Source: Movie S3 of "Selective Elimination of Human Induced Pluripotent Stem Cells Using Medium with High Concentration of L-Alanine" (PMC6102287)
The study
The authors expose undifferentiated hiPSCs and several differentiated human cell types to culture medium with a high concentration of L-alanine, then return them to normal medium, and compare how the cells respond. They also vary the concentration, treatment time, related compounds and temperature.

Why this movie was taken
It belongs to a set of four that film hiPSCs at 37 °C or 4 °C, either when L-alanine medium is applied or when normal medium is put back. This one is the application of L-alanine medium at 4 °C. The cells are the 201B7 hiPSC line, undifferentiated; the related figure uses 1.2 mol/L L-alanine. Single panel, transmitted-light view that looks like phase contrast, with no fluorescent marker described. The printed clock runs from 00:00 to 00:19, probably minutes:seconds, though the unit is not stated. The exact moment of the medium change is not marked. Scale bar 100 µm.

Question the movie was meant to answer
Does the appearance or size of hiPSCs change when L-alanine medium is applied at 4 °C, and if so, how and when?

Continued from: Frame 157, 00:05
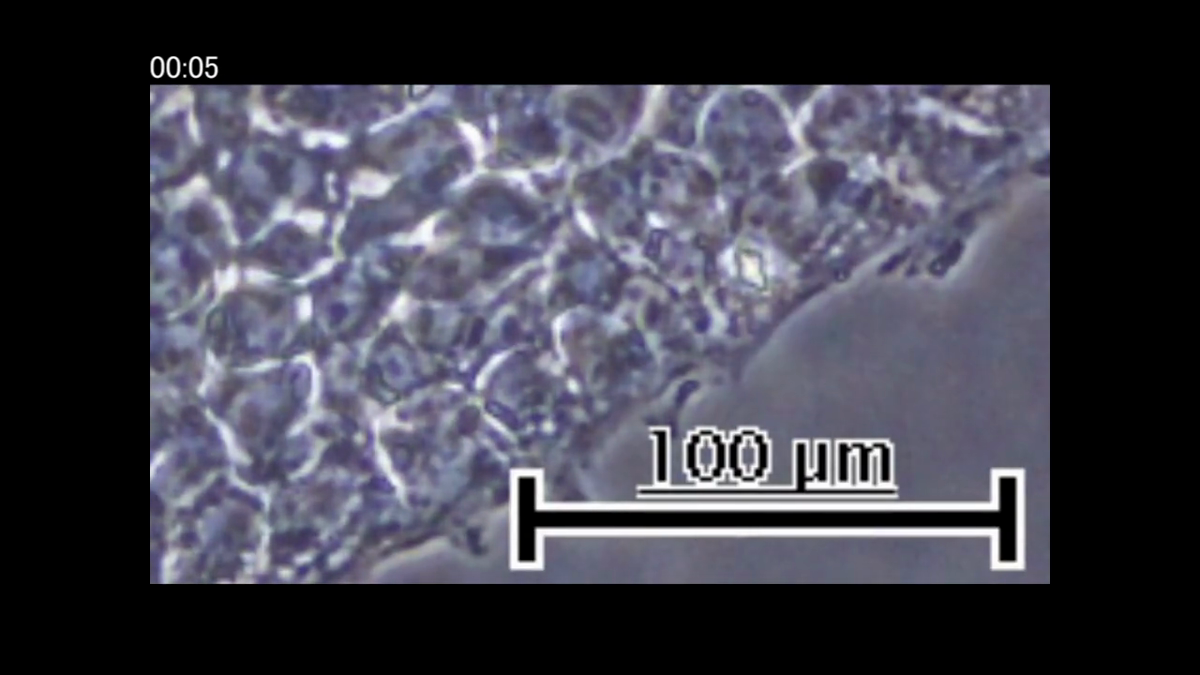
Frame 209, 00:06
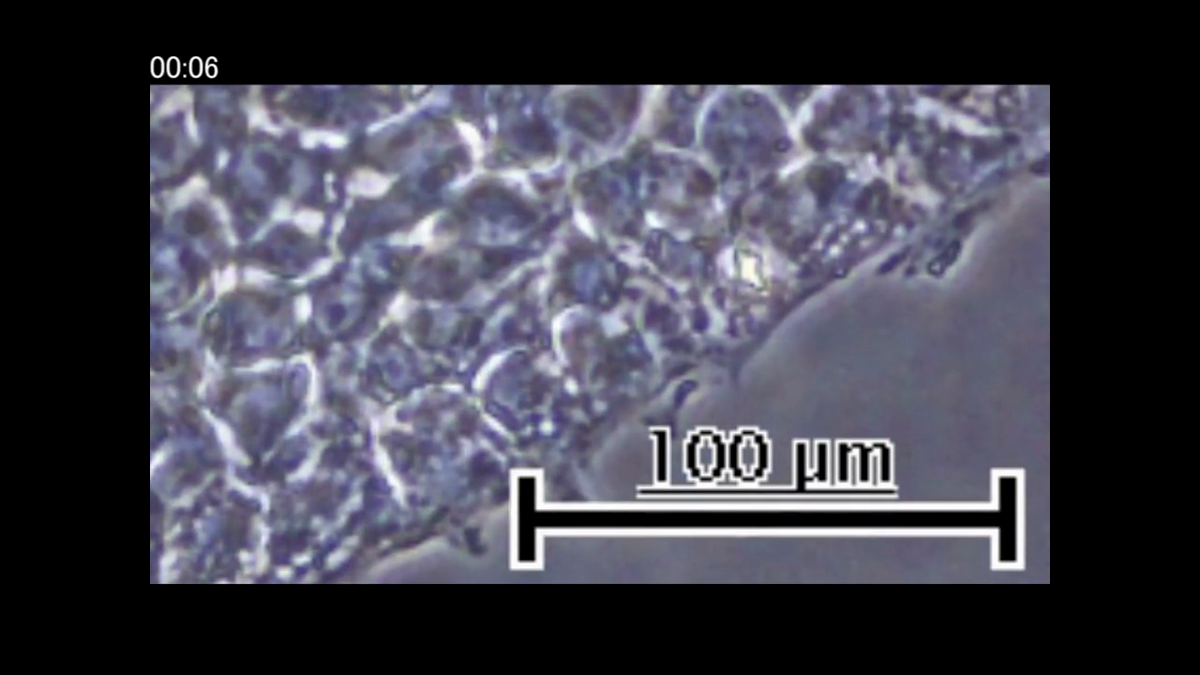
The attached cells are now losing water visibly: they begin to draw in sideways as well as, probably, in height. The clefts flanking a wedge-shaped cell deep in the colony start to widen at about 00:05–00:06 and gain roughly 0.7 µm each by the end of the interval, from about 2.8 to 3.6 µm on one side and 2.2 to 2.9 µm on the other. The bright round bodies in the margin cells, especially beside the refractile cell, stand out clearly, and this persists instead of flickering.

The bright rim at the colony's edge also grows stronger. Alanine-rich medium weakens that contrast, so its recovery is better explained by protein and other solids becoming more concentrated inside the cells, although a small focus shift could contribute.

The free margin stays in place, so integrin adhesions probably hold that edge. The refractile cell stays angular and narrows a little more. The bright bodies could be vesicles, lipid droplets or fluid pockets made visible by shrinkage; new vacuoles are possible but cannot be identified here. Nothing swells, so any alanine uptake has not visibly restored volume.

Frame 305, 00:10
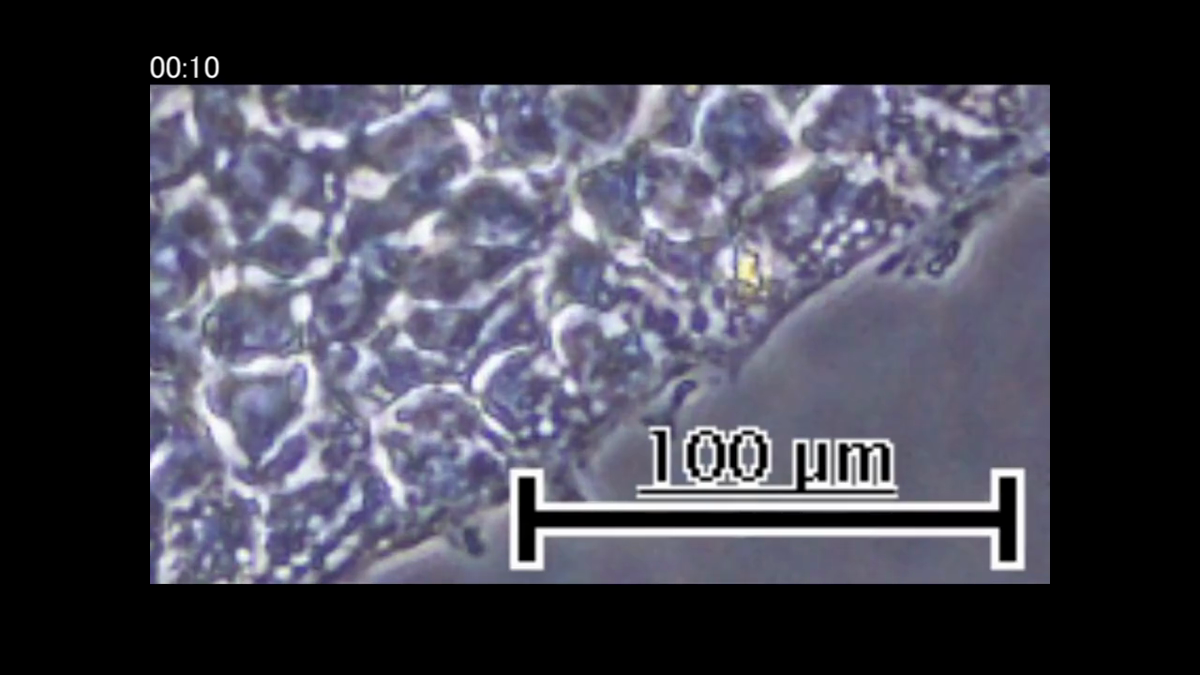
The attached cells keep drawing in sideways, as expected if water leaves faster than alanine enters. From about 00:07 a new cleft opens between the wedge-shaped cell and a sliver-like cell beside it, so the wedge cell becomes outlined on all sides with sharper corners. The clefts already flanking it widen further, from about 3.6 to 4.3 µm on the more open side, and new bright gaps open beside nearby cells, though stronger halos could exaggerate their width. The colony as a whole is still changing at an almost steady rate at the end of the interval, so there is no sign of equilibrium.

The response is uneven. The free margin stays put, probably held by integrin adhesions, and neighbours still touch at corners, so cell–cell junctions may be resisting full separation while unanchored membrane pulls inward. In the margin cells, the bright round bodies, about 2 µm across, become more distinct without obviously growing; vesicles, vacuoles, lipid droplets or small spaces between folded membranes would all fit. The refractile cell narrows further, to about 4–5 µm across.

No swelling is visible.

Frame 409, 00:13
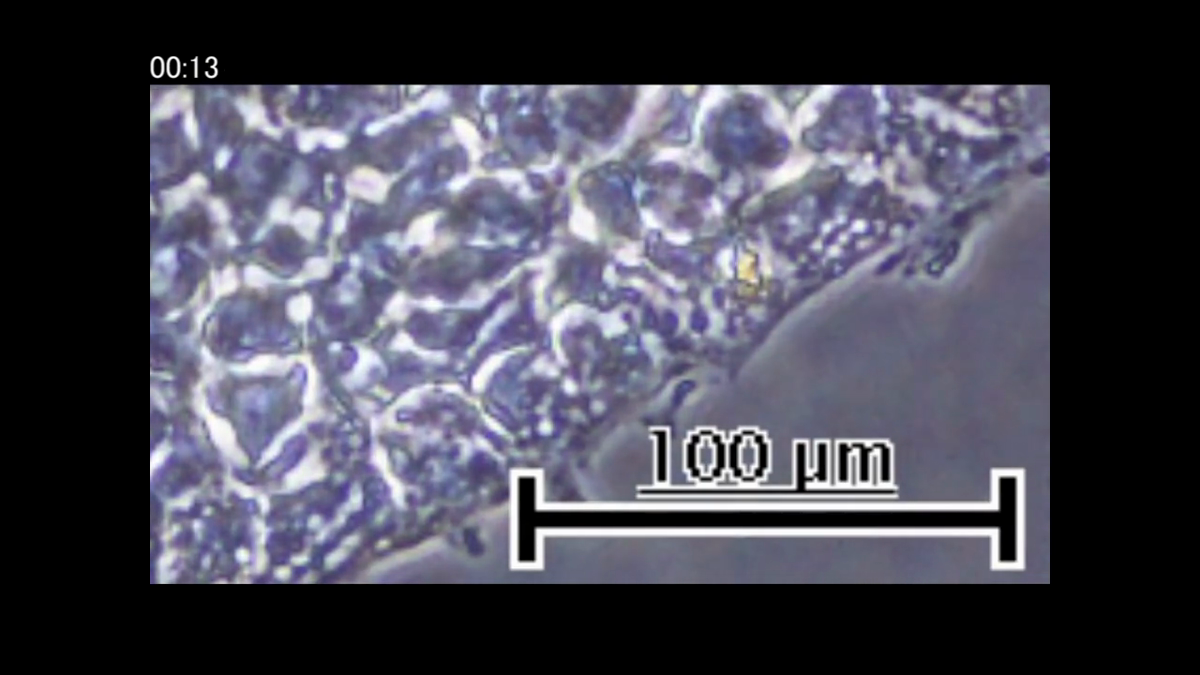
The attached cells are still losing water, but more of the change is now inside the cells than between them. The clefts beside the wedge-shaped cell have nearly stopped widening, at about 4.5 µm on the more open side, and only some others still broaden; the one along its inner edge goes from 3.4 to 3.9 µm. The sliver-like cell stands more clearly apart.

Meanwhile many cell bodies become paler and more refractile at a steady rate, while the cell-free substrate does not change. Medium mixing in would lower contrast at the colony edge, but that rim stays strong, so crowding of protein and organelles fits better: in phase contrast, dense enough cytoplasm can turn from dark to bright. A focus drift could add to it.

Near the wedge-shaped cell, a bright crescent around a small dark body has enlarged. It could be fluid between separating membranes, a vacuole or a bleb; its growth alone does not show alanine uptake or cell swelling. The refractile cell stays narrow and angular.

The free margin still holds, so separation remains mostly internal to the colony, and no cell body visibly regains volume. Slowing of the clefts may mean that adhesions or a stiffened cortex now limit further shape change.

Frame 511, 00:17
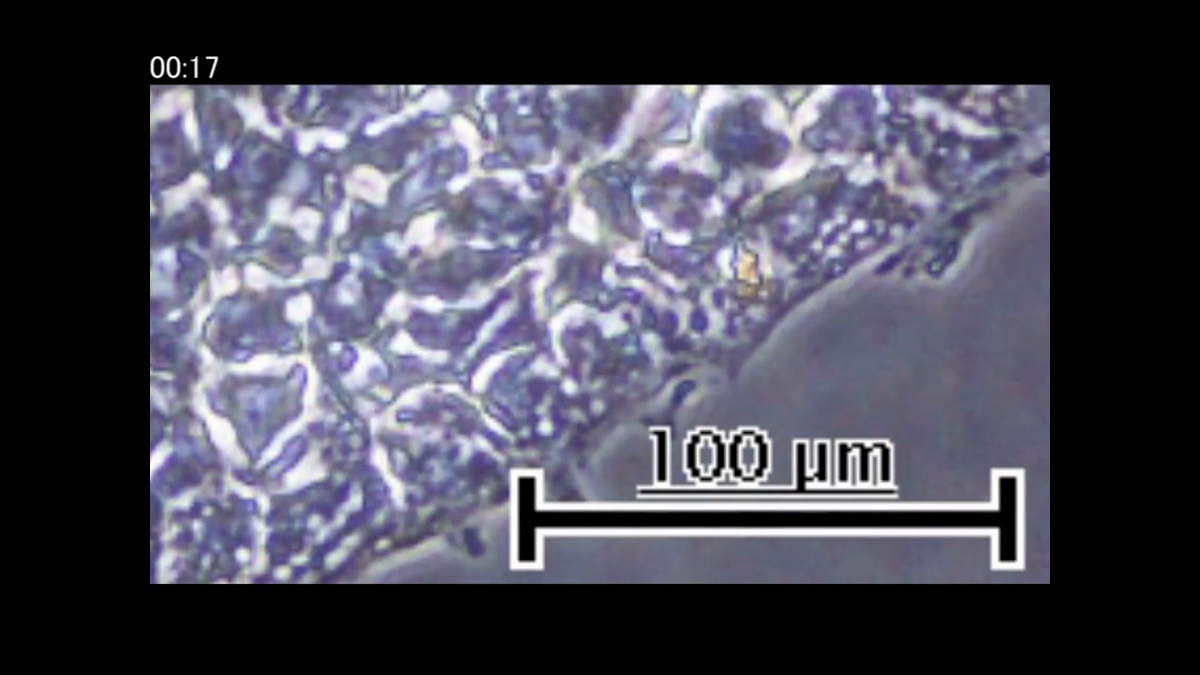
The cells are probably nearing the limit of their shrinkage, where crowded internal solutes almost balance the alanine outside. The clefts around the wedge-shaped cell and the bright crescent nearby are nearly unchanged from 00:13. Many cell bodies continue to pale and thin cell edges and folds become crisper, but the paling is slower by the end of the interval than before, consistent with a little more water loss at a falling rate, although focus could contribute.

If alanine stayed outside, a roughly fivefold osmolarity rise would probably leave a typical mammalian cell near half its volume, because protein and other solids cannot leave with the water. For comparison, human leukaemia cells in medium with 300 mM added sucrose, a much smaller step, shrink to about two-thirds (PMC6973338). That offers a natural stopping point, but volume is not measurable here. The clefts remain open and the refractile cell stays angular, so alanine entry has not visibly restored volume. The margin still holds, so adhesion survives the shrinkage so far.

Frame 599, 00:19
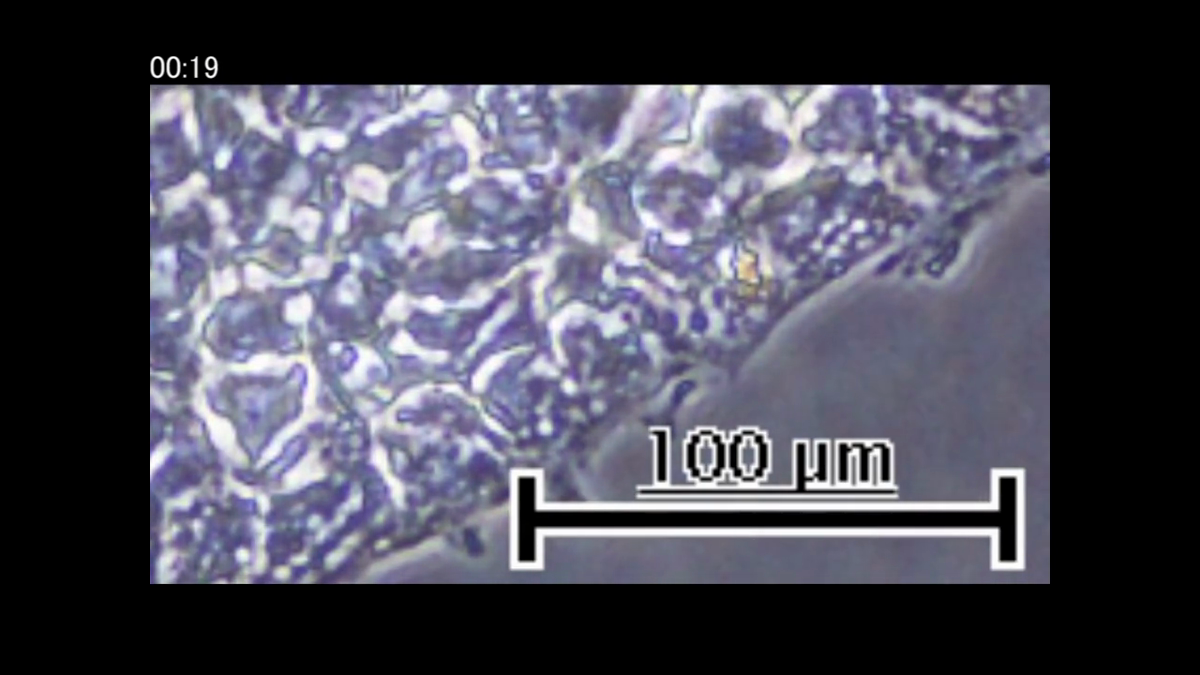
The cells hold their shrunken state, so water now probably leaves little faster than it enters. The wedge-shaped cell, the clefts around it and the bright crescent nearby are essentially unchanged from 00:17, the refractile cell stays angular, and the margin remains attached. Cell bodies still pale very slightly, more slowly than before, so the approach to balance is not quite finished. This supports a near balance between crowded internal solutes and the alanine outside, although adhesions or a stiff cortex could also hold the outlines steady while slower volume changes continue.

Across the movie, the medium arrives late in the 00:02 tick, the clefts widen most between about 00:05 and 00:10, and the cell bodies go on changing until the end at a falling rate, so cold does not prevent a fast response that looks like osmotic water loss. Nothing has re-expanded, so any alanine uptake has not visibly restored volume. The clock almost certainly reads minutes:seconds, so this is only about 17 s of exposure, too short to rule out slow uptake.

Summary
Cell volume follows water, which crosses membranes quickly, while solutes mostly need carriers and pumps that cold slows. Medium with 1.2 mol/L alanine should therefore draw water out unless alanine enters equally fast. The hiPSCs are unchanged until late in the 00:02 tick, when the colony's bright rim and the refractile cell lose contrast almost at once and brief whiteouts begin: the denser medium has arrived. By 00:04 the refractile cell is smaller and angular. From about 00:05 the rim regains contrast and clefts between attached cells widen, by roughly 0.5–2 µm each around one wedge-shaped cell, mostly by 00:10; a new cleft opens beside it from about 00:07. Many cell bodies grow paler and more refractile, steadily to about 00:14 and ever more slowly to 00:19, while the substrate stays constant. The free margin holds throughout, presumably through integrin adhesions. Nothing visibly swells back, so any alanine uptake has not restored volume within this time.

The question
Yes, appearance changes, and size very probably decreases. Compare 00:02 with 00:04 for the medium's arrival and the refractile cell, 00:05 with 00:10 for cleft opening and bright round bodies in margin cells, and 00:10 with 00:19 for paling cell bodies as clefts level off. The clock almost certainly reads seconds, so shrinkage begins within a few seconds of exposure. The 37 °C movie (S1) shows a similar sequence and time course: the tissue brightening is half complete about 8 s after its first whiteout, against about 9 s here, so cold hardly alters the shrinkage, with one movie each. Movie S4 starts with these same cells, still shrunken, and normal medium at 4 °C returns them toward their starting look over about a minute, without the large spherical blebs seen at 37 °C (S2). This fits reversible water loss here and alanine loading mainly in the warm, but alanine is not measured. Cell height and volume are not measured either, and no equally hypertonic control is filmed, so osmotic and alanine-specific effects cannot be separated.

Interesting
First, bright round bodies about 2 µm across appear in margin cells from about 00:03–00:04 and are prominent by 00:10. They also form at 37 °C, and fade within about 20 s when these cells get normal medium in S4, so they depend on the shrunken state. They could be vacuoles, exposed lipid droplets or fluid pockets under detached membrane. I am confident they appear, but unsure of their identity. Fluid-phase dextran, a membrane dye and a lipid-droplet stain with confocal imaging would distinguish these.

Second, internal clefts open while the margin stays fixed. Matrix adhesion may outlast the pull on cell–cell contacts, though stronger halos may exaggerate the gaps. I am moderately sure. Imaging E-cadherin, paxillin and a membrane marker, with or without E-cadherin blockade, would test it.

Third, the refractile cell changes shape a second or more before the interior clefts open. In S4 it becomes oval again by about 00:16, so its membrane still works as an osmotic barrier and it is probably not a dead, leaky cell. Interior cells may meet alanine later, or junctions may delay lateral shrinkage. I am unsure, since this is one unusual cell. A tracer dye in the medium, with cell height measured in 3D and equally hypertonic sucrose or mannitol for comparison, would separate delivery, mechanics and alanine-specific effects.

